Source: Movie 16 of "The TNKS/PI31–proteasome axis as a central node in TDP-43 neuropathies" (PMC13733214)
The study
The authors use cultured cells, primary mouse neurons and an ALS model mouse (Prp-TDP-43 A315T, expressing mutant human TDP-43) to ask how TDP-43 and the enzyme tankyrase (TNKS) relate to proteasome activity and to proteasome movement in axons.

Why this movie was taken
It is one of four movies (13 to 16) of the transgenic, inhibitor-treated condition; the others cover wild-type and transgenic neurons with DMSO or XAV939. Live primary spinal cord cultures from E12.5 transgenic embryos (about 60-70% motor neurons) were given the TNKS inhibitor XAV939 (2 µM, 15 h), then the fluorescent probe MV151 (1 µM, 1 h), and imaged at day 6 in vitro by spinning-disc confocal. Red is MV151, which labels active 20S proteasomes. In the paper's figure, yellow lines are particle tracks; the short yellow line here is probably one. Single panel. Scale bar 15 µm. Printed clock 0:00 to 3:00, probably min:s; tracking is stated at 0.5 s per frame.

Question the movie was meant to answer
Do labelled proteasomes move along axons in these neurons, and if so how far, how fast and in which direction relative to the cell body?

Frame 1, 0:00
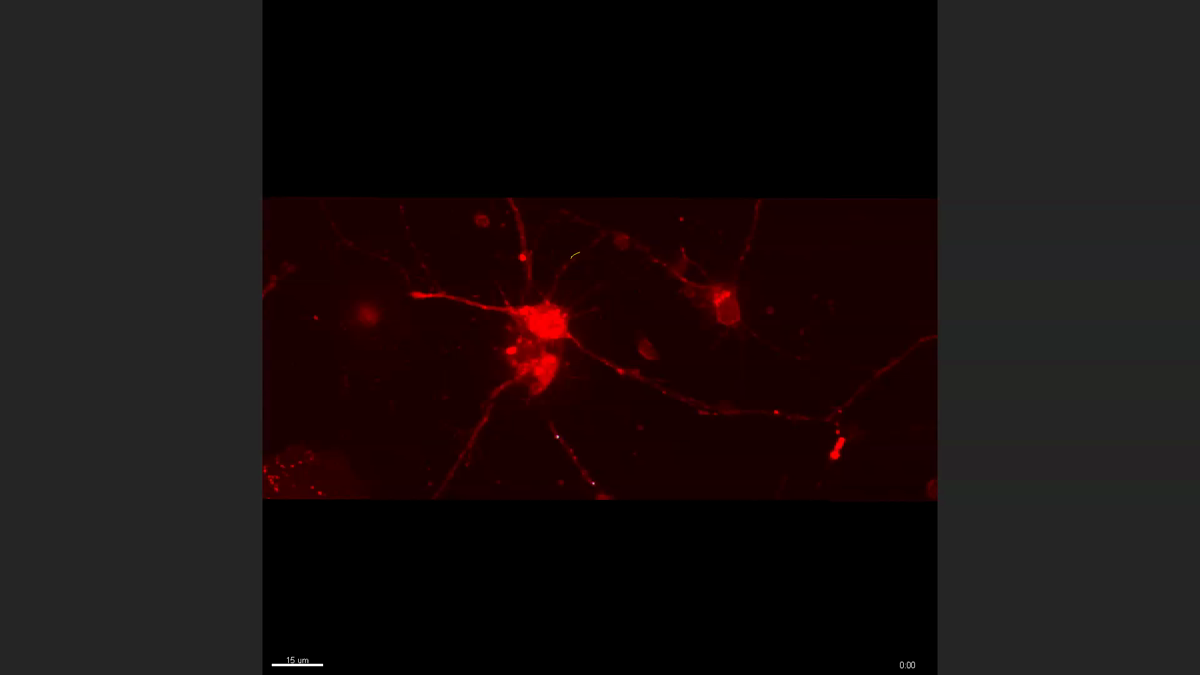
These spinal cord neurons, probably mostly motor neurons, must supply proteasomes to neurites that extend far from the cell body. The 20S core degrades proteins, usually with regulatory caps that admit ubiquitinated substrates. MV151 binds covalently to its active sites, so brightness marks cores that were active when the probe was added, although the labelled sites are then blocked (PMC6438883). In other neurons, proteasomes travel along microtubules, partly by hitching onto membranous carriers, and the adaptor PI31, a tankyrase target, is proposed to couple them to motor proteins (PMC10319324). XAV939 blocks tankyrase, so the experiment asks whether axonal movement occurs in neurons expressing mutant TDP-43 when that enzyme is inhibited.

At the start, labelled proteasomes are concentrated in a clump of one or two adjoining cell bodies, whose uneven, lobed outline could mean crowding or poor health. Several neurites radiate from it, carrying a weaker, continuous signal that probably reflects dispersed proteasomes, plus discrete puncta. Those puncta are probably clusters or carrier-bound proteasomes, though probe trapped in lysosomes could look similar. A broad, flat cell near the edge, perhaps non-neuronal, also holds many puncta.

The probable track, about 3 µm long, lies on a thin, faint neurite roughly 15 µm from the edge of the clump. One frame cannot give direction or speed, and nothing here identifies that neurite as an axon.

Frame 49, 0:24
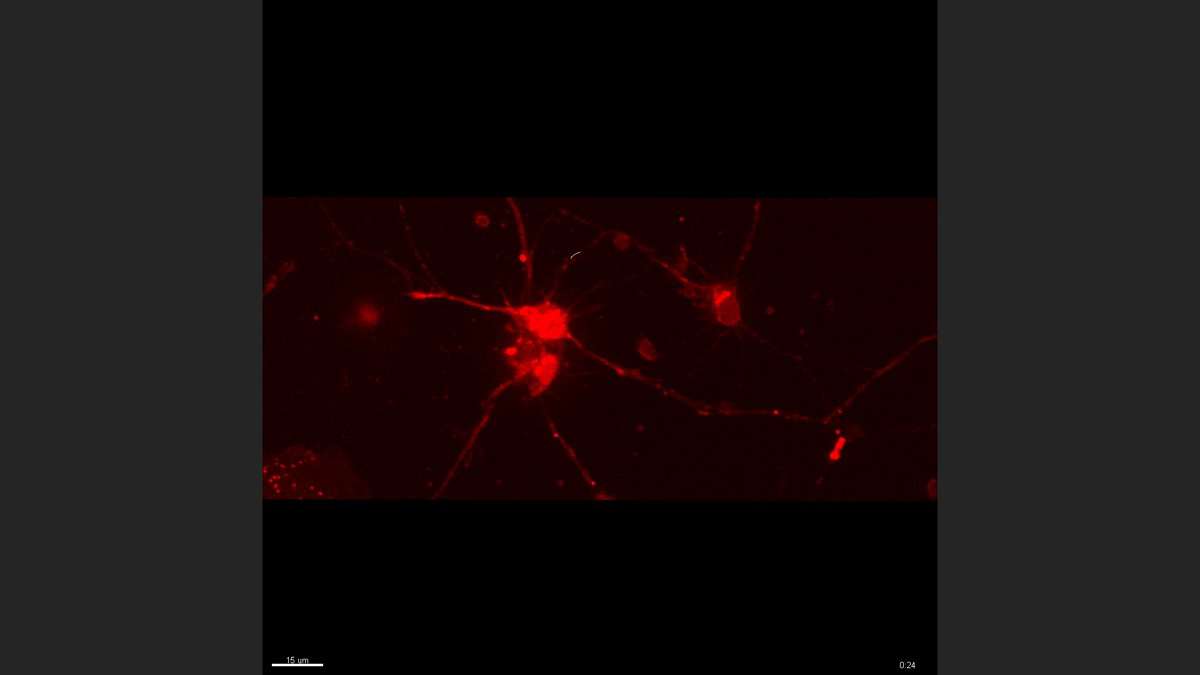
A mobile minority of labelled proteasome clusters is already travelling along the neurites, while most clusters stay in place. On the long neurite, one cluster probably moves 5-6 µm toward the clump between 0:06 and 0:24, about 0.3 µm/s. Farther out, near where the long neurite forks, another creeps about 4 µm from a side branch onto the main neurite. On the thin neurite, a faint cluster goes the other way, from about 9 to 13 µm from the clump. Movement in both directions fits dynein and kinesin working on microtubules. A new image arrives only every 6 s, so these speeds are averages.

On the neurite leading away below the clump, the two brightest puncta hold position to within about 0.5 µm, while a dimmer one between them advances roughly 1.5 µm toward the cell bodies and passes a stationary neighbour. The pale marks on the two bright puncta are gone by 0:24 while the puncta remain, so they were probably tracking marks, and their loss does not mean lost activity.

The probable track is unchanged, so it likely shows a whole path. Puncta in the flat cell rearrange. None of this can be attributed to XAV939 or mutant TDP-43 without the matching conditions.

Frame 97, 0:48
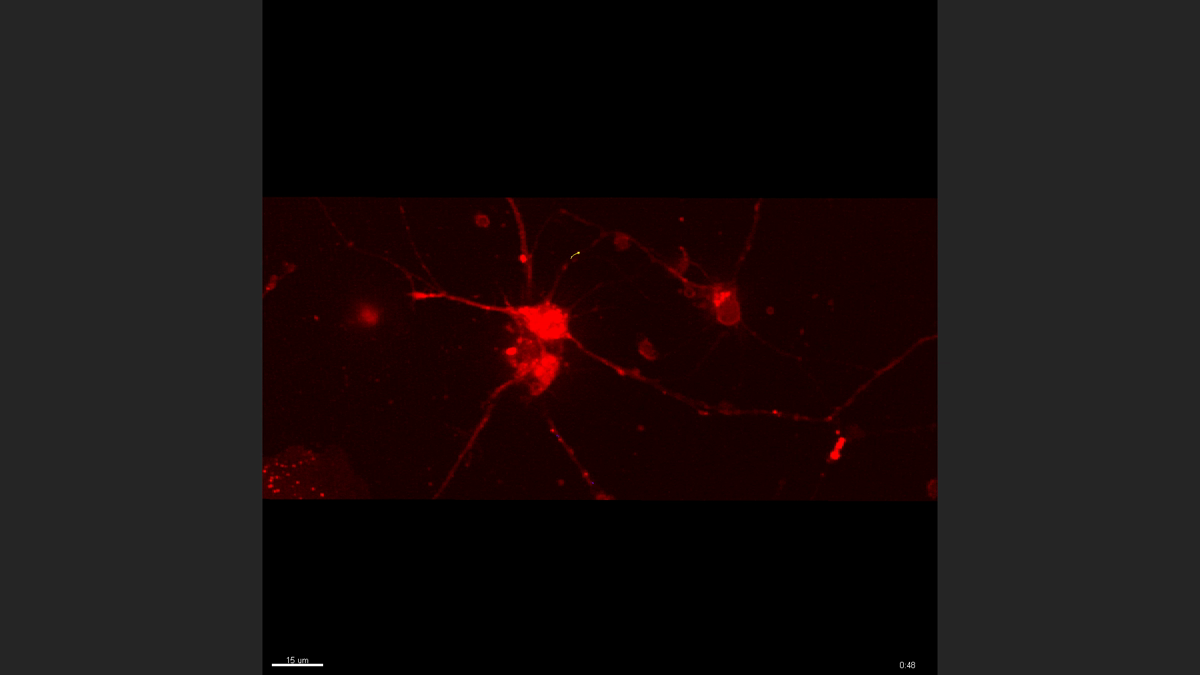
Labelled proteasome clusters on the neurite below the clump now move toward the cell bodies at several places. The upper bright punctum steps about 1.7 µm between 0:24 and 0:36, then stops. The lower one covers about 3.7 µm between 0:30 and 0:48, near 0.2 µm/s. The dimmer cluster between them keeps travelling and gains 5-6 µm, close to 0.3 µm/s in its faster stretch. A punctum on the same neurite stays put throughout, so the neurite is not simply shortening and carrying its contents. Separate starts and stops fit motor-driven transport, probably by dynein.

On the thin neurite, the faint cluster is probably the one that continues outward and reaches the far end of the probable track by 0:42. A bright tracking symbol appears there by 0:48, so scoring apparently starts at that point. The outward phase totals about 8 µm, though the cluster is not resolved at 0:30, so its identity is likely rather than certain.

On the long neurite, one cluster runs another 3 µm toward the clump and fades from view, and a second, waiting beyond the fork, sets off at about 0:36 and reaches the fork by 0:48. Other clusters remain paused or anchored.

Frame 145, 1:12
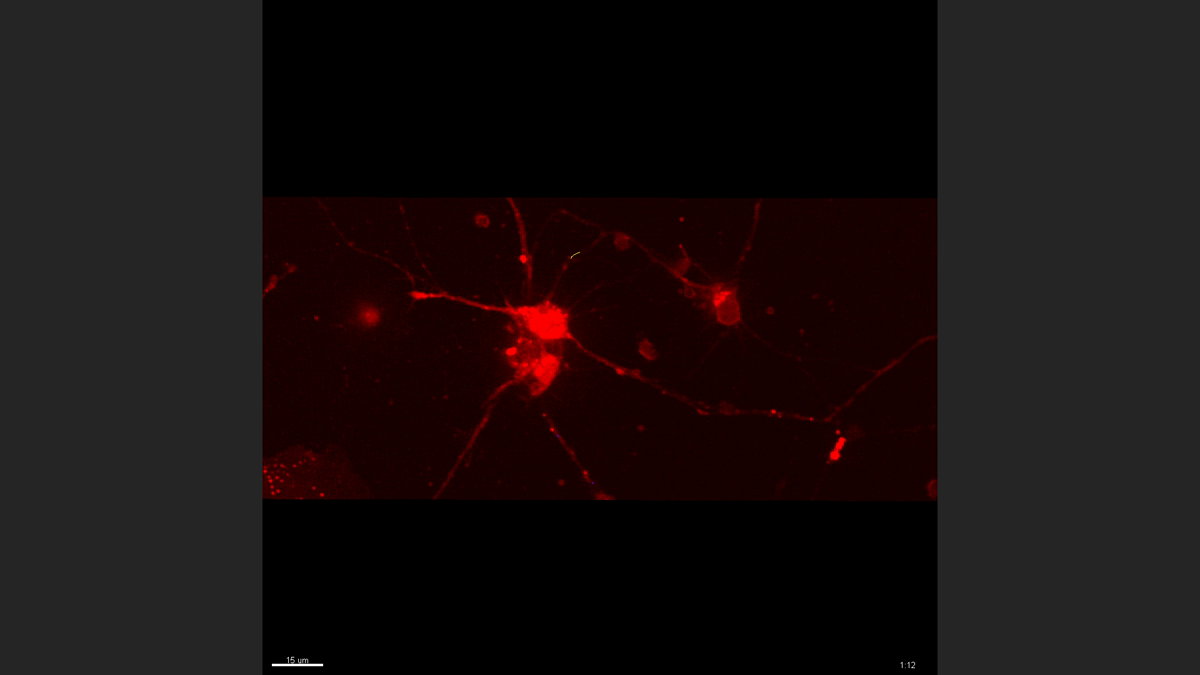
The tracked proteasome cluster on the thin neurite has reversed and moved toward the clump. Its tracking symbol goes from the outer to the inner end of the line between 0:48 and 0:54, about 3 µm in one 6 s image step, so roughly 0.5 µm/s on average, then stays there. A faint cluster remains at the inner end at 1:06 after the symbol has gone, so only the tracking ended. Outward movement followed by return suggests that opposing motors act on one cargo, although microtubule polarity here is unknown.

On the neurite below the clump, the travelling cluster passes the upper bright punctum, which does not move, and by 1:12 is close to the cell bodies. It has covered about 15 µm since 0:00, about 0.3 µm/s over the last 36 s. That is sustained retrograde transport if the neurite belongs to this clump.

On the long neurite, the cluster that waited beyond the fork enters and runs inward at about 0.25 µm/s, a dimmer one ahead of it moves some 5 µm, and a third, paused since 0:24, restarts at about 1:06. Mobile clusters thus move past stationary ones despite XAV939; whether the inhibitor changed their frequency needs the matching conditions.

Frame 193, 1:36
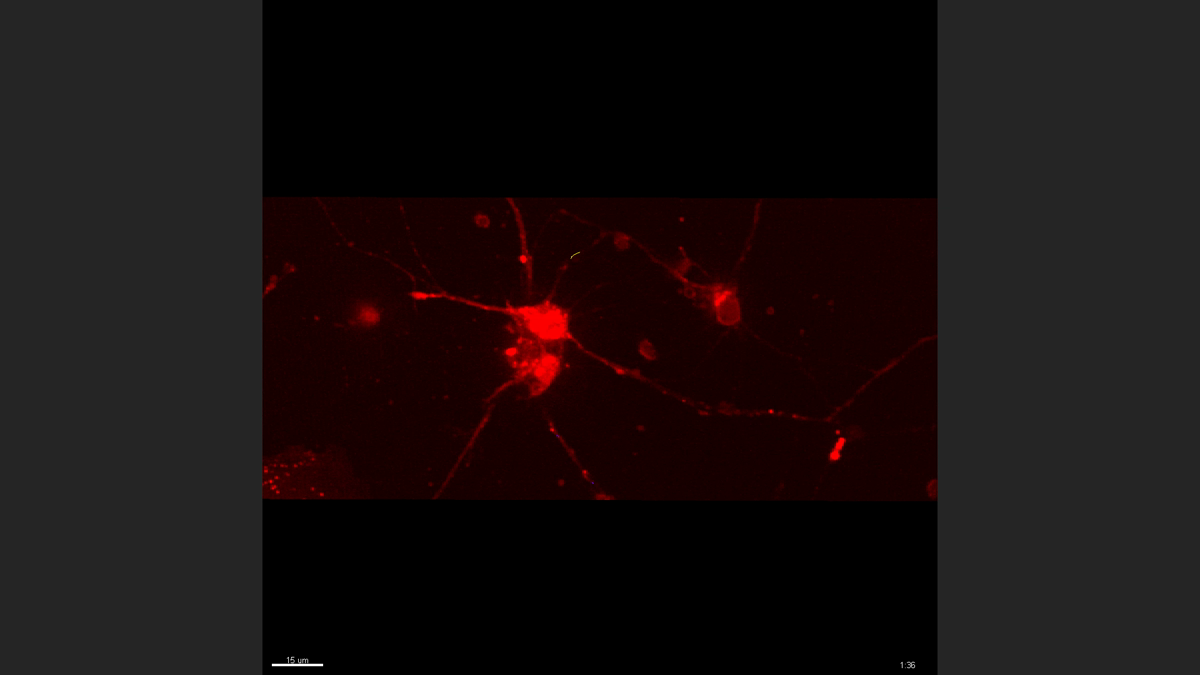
Proteasome transport toward the clump continues on the long neurite. The cluster that restarted at about 1:06 runs a further 5-6 µm inward at about 0.24 µm/s, and the one that came in from beyond the fork gains about 4 µm more. A large bright cluster between them shifts by only 1-2 µm, so cargo on one stretch of neurite is either running or almost anchored, rather than carried along by the neurite itself.

On the neurite below the clump, both bright puncta hold position to within about 0.5 µm. The cluster that ran inward past them is last resolved close to the cell bodies at 1:12 and is not seen again, so it probably entered the cell body or left focus. Faint short lines near the puncta's starting positions are probably further track marks, so the authors probably scored this neurite too.

On the thin neurite, a punctum leaves the inner end of the track between 1:12 and 1:18 and ends some 4 µm nearer the clump, beside a stationary punctum. The tracked cluster therefore probably resumed its inward run. Puncta in the flat cell and in the lower cell body rearrange, probably through local organelle movement.

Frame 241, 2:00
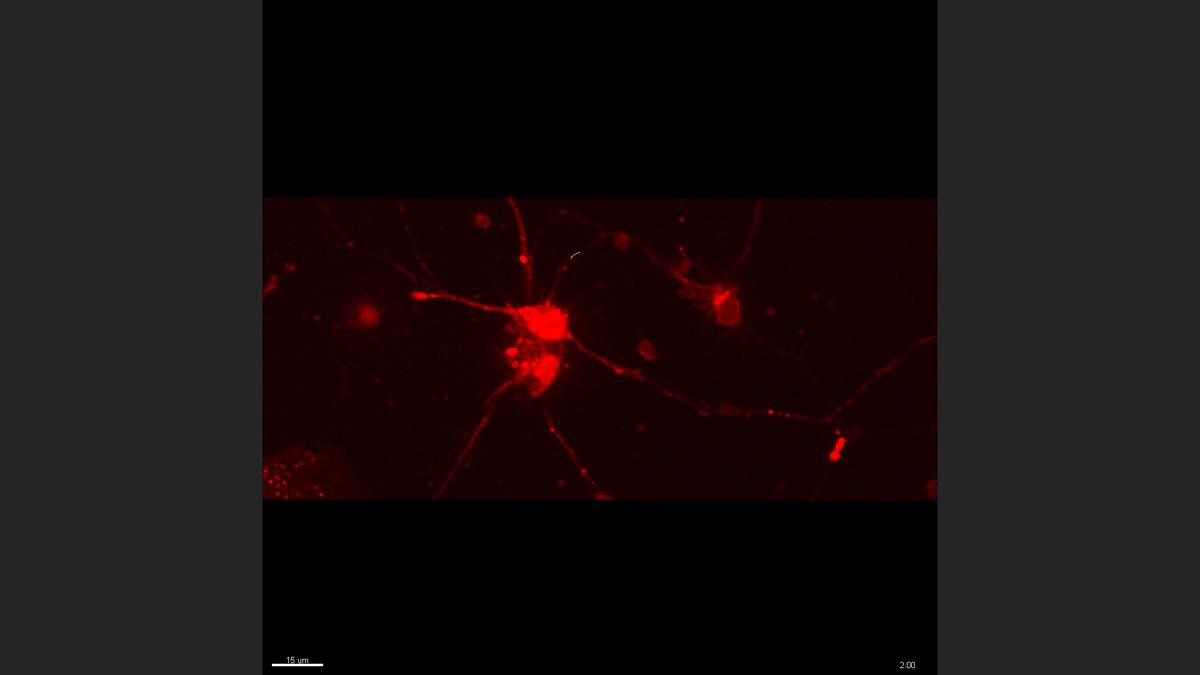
Proteasome clusters keep moving inward on the long neurite. The leading runner gains another 4 µm and by 2:00 is slowing beside a stationary punctum. The cluster that entered from beyond the fork slows to about 2 µm in 24 s, and another between them moves about 3 µm in short steps. Slowing near stationary material could be a pause at a crowded or anchored site, but frame spacing hides the details.

On the neurite below the clump, the upper punctum stays within 0.3 µm of its place, while the lower one creeps about 0.6 µm toward the cell bodies. That is near the measurement limit, but every recent image shows it in the same direction, which random tethered jitter would not do. On the thin neurite, the cluster that probably ran inward comes to rest about 9 µm from the clump, close to where it was first seen.

At the swollen part of the sideways neurite, a fine process lengthens from about 1 µm before 0:40 to about 5 µm now, so the neuron is still remodelling this region. Local organelle movement also continues in the flat cell. Assigning any of this to XAV939 or mutant TDP-43 still needs the matching conditions.

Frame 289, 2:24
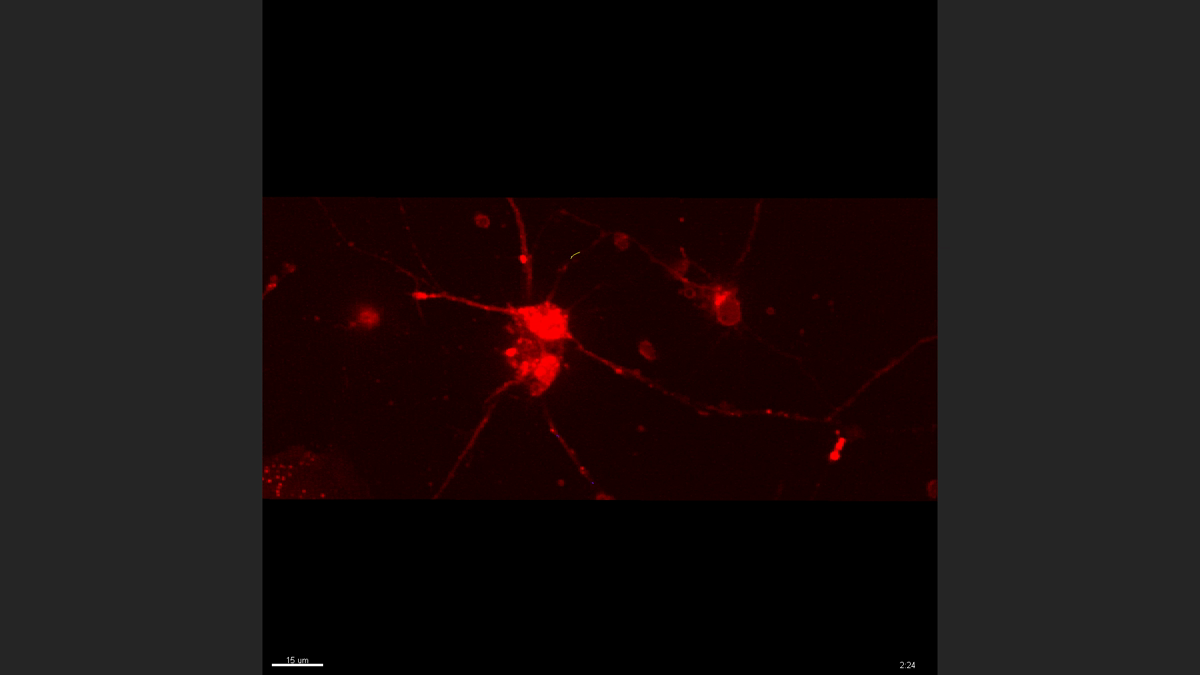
Proteasome transport on the long neurite continues in bursts. A bright cluster moves past the stationary punctum between 2:06 and 2:18 and pauses about 5 µm nearer the clump. It is probably the earlier runner, though two clusters lie so close together there that they could have exchanged identities. The cluster that came in from beyond the fork is almost still, and another behind the runner advances about 3 µm before it becomes hard to follow.

On the neurite below the clump, the upper punctum stays put and the lower one creeps a further 0.8 µm toward the cell bodies. Its steady direction now favours slow net transport, or drag on a tethered carrier, over jitter in a fixed organelle. A dimmer companion beside it lags behind, so the two are separating and the neurite is not carrying both together. On the thin neurite, the tracked cluster has probably stayed paused since about 1:48.

Puncta in the flat cell look somewhat weaker than early in the recording and continue to rearrange. Its diffuse signal has fallen by a similar fraction, so bleaching or a small focus change is a likelier cause than lost proteasome activity.

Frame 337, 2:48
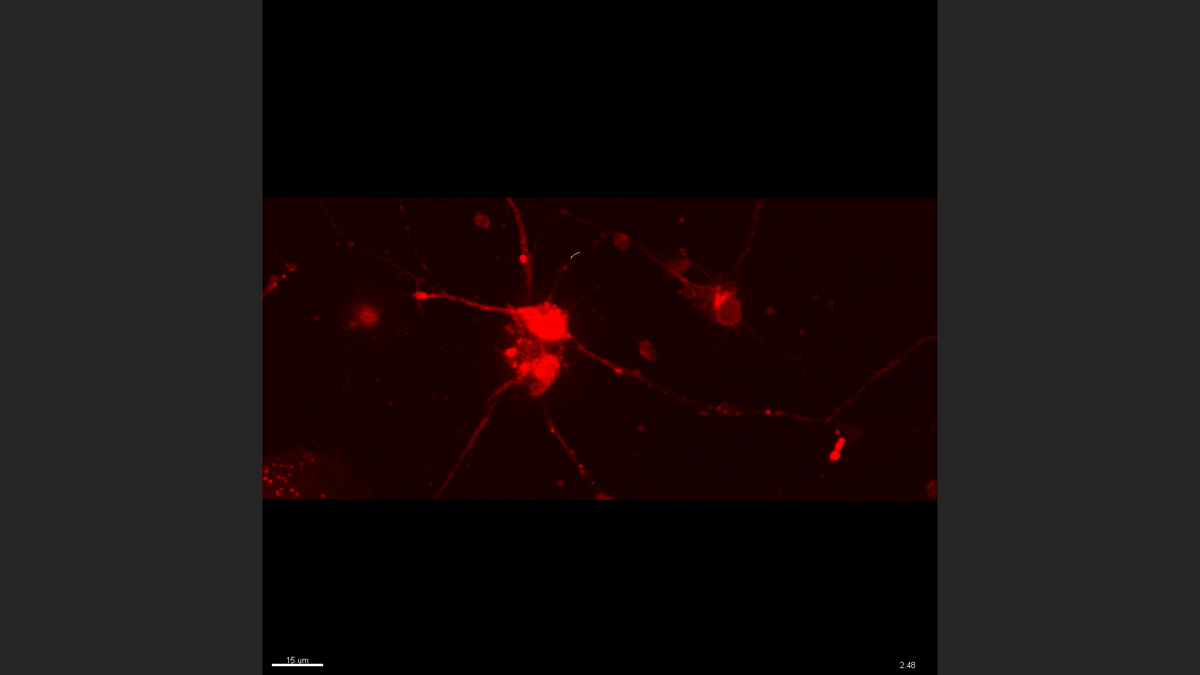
The long neurite still transports proteasome clusters, though fewer run now. The cluster that entered from beyond the fork restarts at about 2:30 and moves some 2 µm inward, while the one nearest the clump rests almost unmoved. A faint punctum may drift several micrometres outward, but it passes through other signal and cannot be followed with confidence.

On the neurite below the clump, the upper punctum holds its place and the lower one creeps nearly 1 µm closer to the cell bodies, leaving its dimmer companion behind. Slow movement in one direction fits intermittent pulling by motors better than tethered jitter. The tracked cluster on the thin neurite does not visibly resume movement. The weaker continuous signal along the neurites probably includes dispersed proteasomes, which could diffuse without shifting any visible spot; photobleaching and recovery would be needed to test that.

In the flat cell, puncta rearrange again and both they and the diffuse signal remain dimmer than early on, consistent with gradual bleaching or slow focus change. Linking the neurite transport to XAV939 or mutant TDP-43 still needs the matching conditions.

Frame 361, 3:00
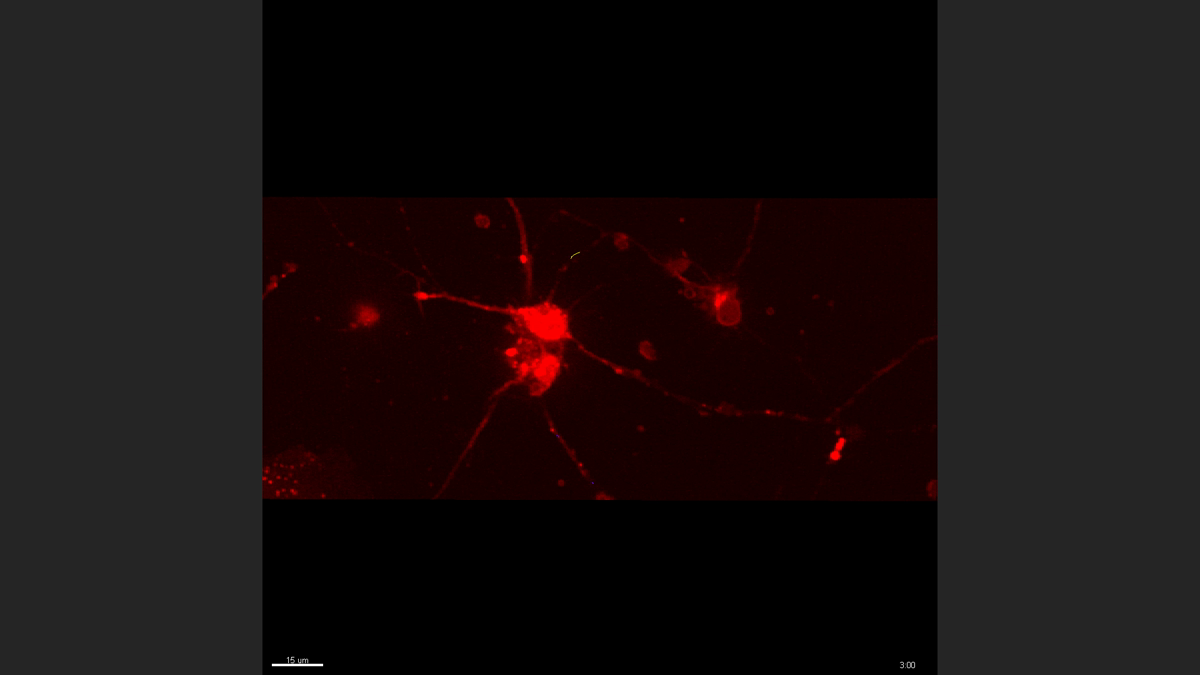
The neurons end the recording still moving a few proteasome clusters. On the long neurite, one cluster leaves a stationary group and runs 3-4 µm toward the clump between 2:48 and 3:00, about 0.3 µm/s. On the neurite below the clump, the upper punctum stays put and the lower one continues its slow creep, ending 6-7 µm nearer the cell bodies than at 0:00. The tracked cluster on the thin neurite shows no new run, and puncta in the flat cell still rearrange.

The two faint marks on the neurite below the clump lie where its two bright puncta sat at 0:00, one about 2 µm beyond the upper punctum and the other 6-7 µm beyond the lower one. The pale symbols on those puncta had gone by 0:24, before either moved, so the short lines probably record their early stationary phase and not the displacements that followed.

Overall, several clusters ran 5-15 µm, almost all toward the clump, while most others stayed in place. Proteasome transport therefore persists under XAV939 in these mutant neurons. Whether this is rescue, suppression or no effect cannot be judged from this movie.

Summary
These spinal cord neurons keep many MV151-labelled proteasomes in clumped cell bodies and spread the rest along neurites, as weak continuous signal and discrete clusters. Most clusters stay in place, but a mobile minority travels throughout the recording, mainly toward the clump. On the lower neurite, one cluster covered about 15 µm and reached the cell bodies by 1:12, passing stationary neighbours. The upper bright cluster stepped 1.7 µm between 0:24 and 0:36 and then stopped. The lower one moved 3.7 µm between 0:30 and 0:48, then crept to a total of 6-7 µm. On the long neurite, several clusters ran 5-15 µm inward, including two that entered at the distal fork. On the thin neurite, a cluster probably went about 8 µm outward by 0:42, reversed, and returned to near its starting point by about 1:48. The authors' line covers only the 3 µm first part of that return. Pauses could keep proteasomes available locally, but lysosomal probe remains possible.

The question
Yes for these neurites, although none is identified as an axon. Runs covered about 3-15 µm at roughly 0.2-0.35 µm/s, averaged over a new image every 6 s, so brief faster movement is hidden. The scored track gives about 0.5 µm/s over one such step. At least seven clusters moved toward the clump, which is retrograde if these neurites belong to it. One clear outward movement, on the thin neurite, was followed by reversal; another on the long neurite is doubtful. In one wild-type, vehicle-treated movie of the same series, clusters on a neurite also moved both ways. Single cells cannot show an effect of XAV939 or mutant TDP-43.

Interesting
First, movement on the lower and long neurites is strongly biased toward the clump, and running clusters pass neighbours that stay put, so neurite shortening does not explain it. Dynein-driven carriers, perhaps endolysosomes holding probe, would fit. Confidence is high for the direction and low for the carrier. Co-imaging lysosomes and a tagged 20S subunit, with and without acute dynein inhibition, would separate these.

Second, the bright swelling on the sideways neurite extends a fine process from about 1 µm before 0:40 to 5 µm by 2:00, while its own outer edge draws back 1-2 µm and a spike near the cell body shortens by roughly 5-6 µm over the recording. The neuron is probably remodelling its processes, though focus change could exaggerate it. Confidence is high for the new process and moderate for the retraction. A membrane dye and longer imaging would test it.

Third, a neighbouring cell keeps a bright proteasome patch at one side of its rounded body throughout. It may be a juxtanuclear hub, an aggresome-like deposit or lysosomal probe. Confidence is high for the asymmetry and low for its identity. Staining for centrosome, ubiquitin, TDP-43 and LAMP1, with a competing proteasome inhibitor as a probe control, would help.

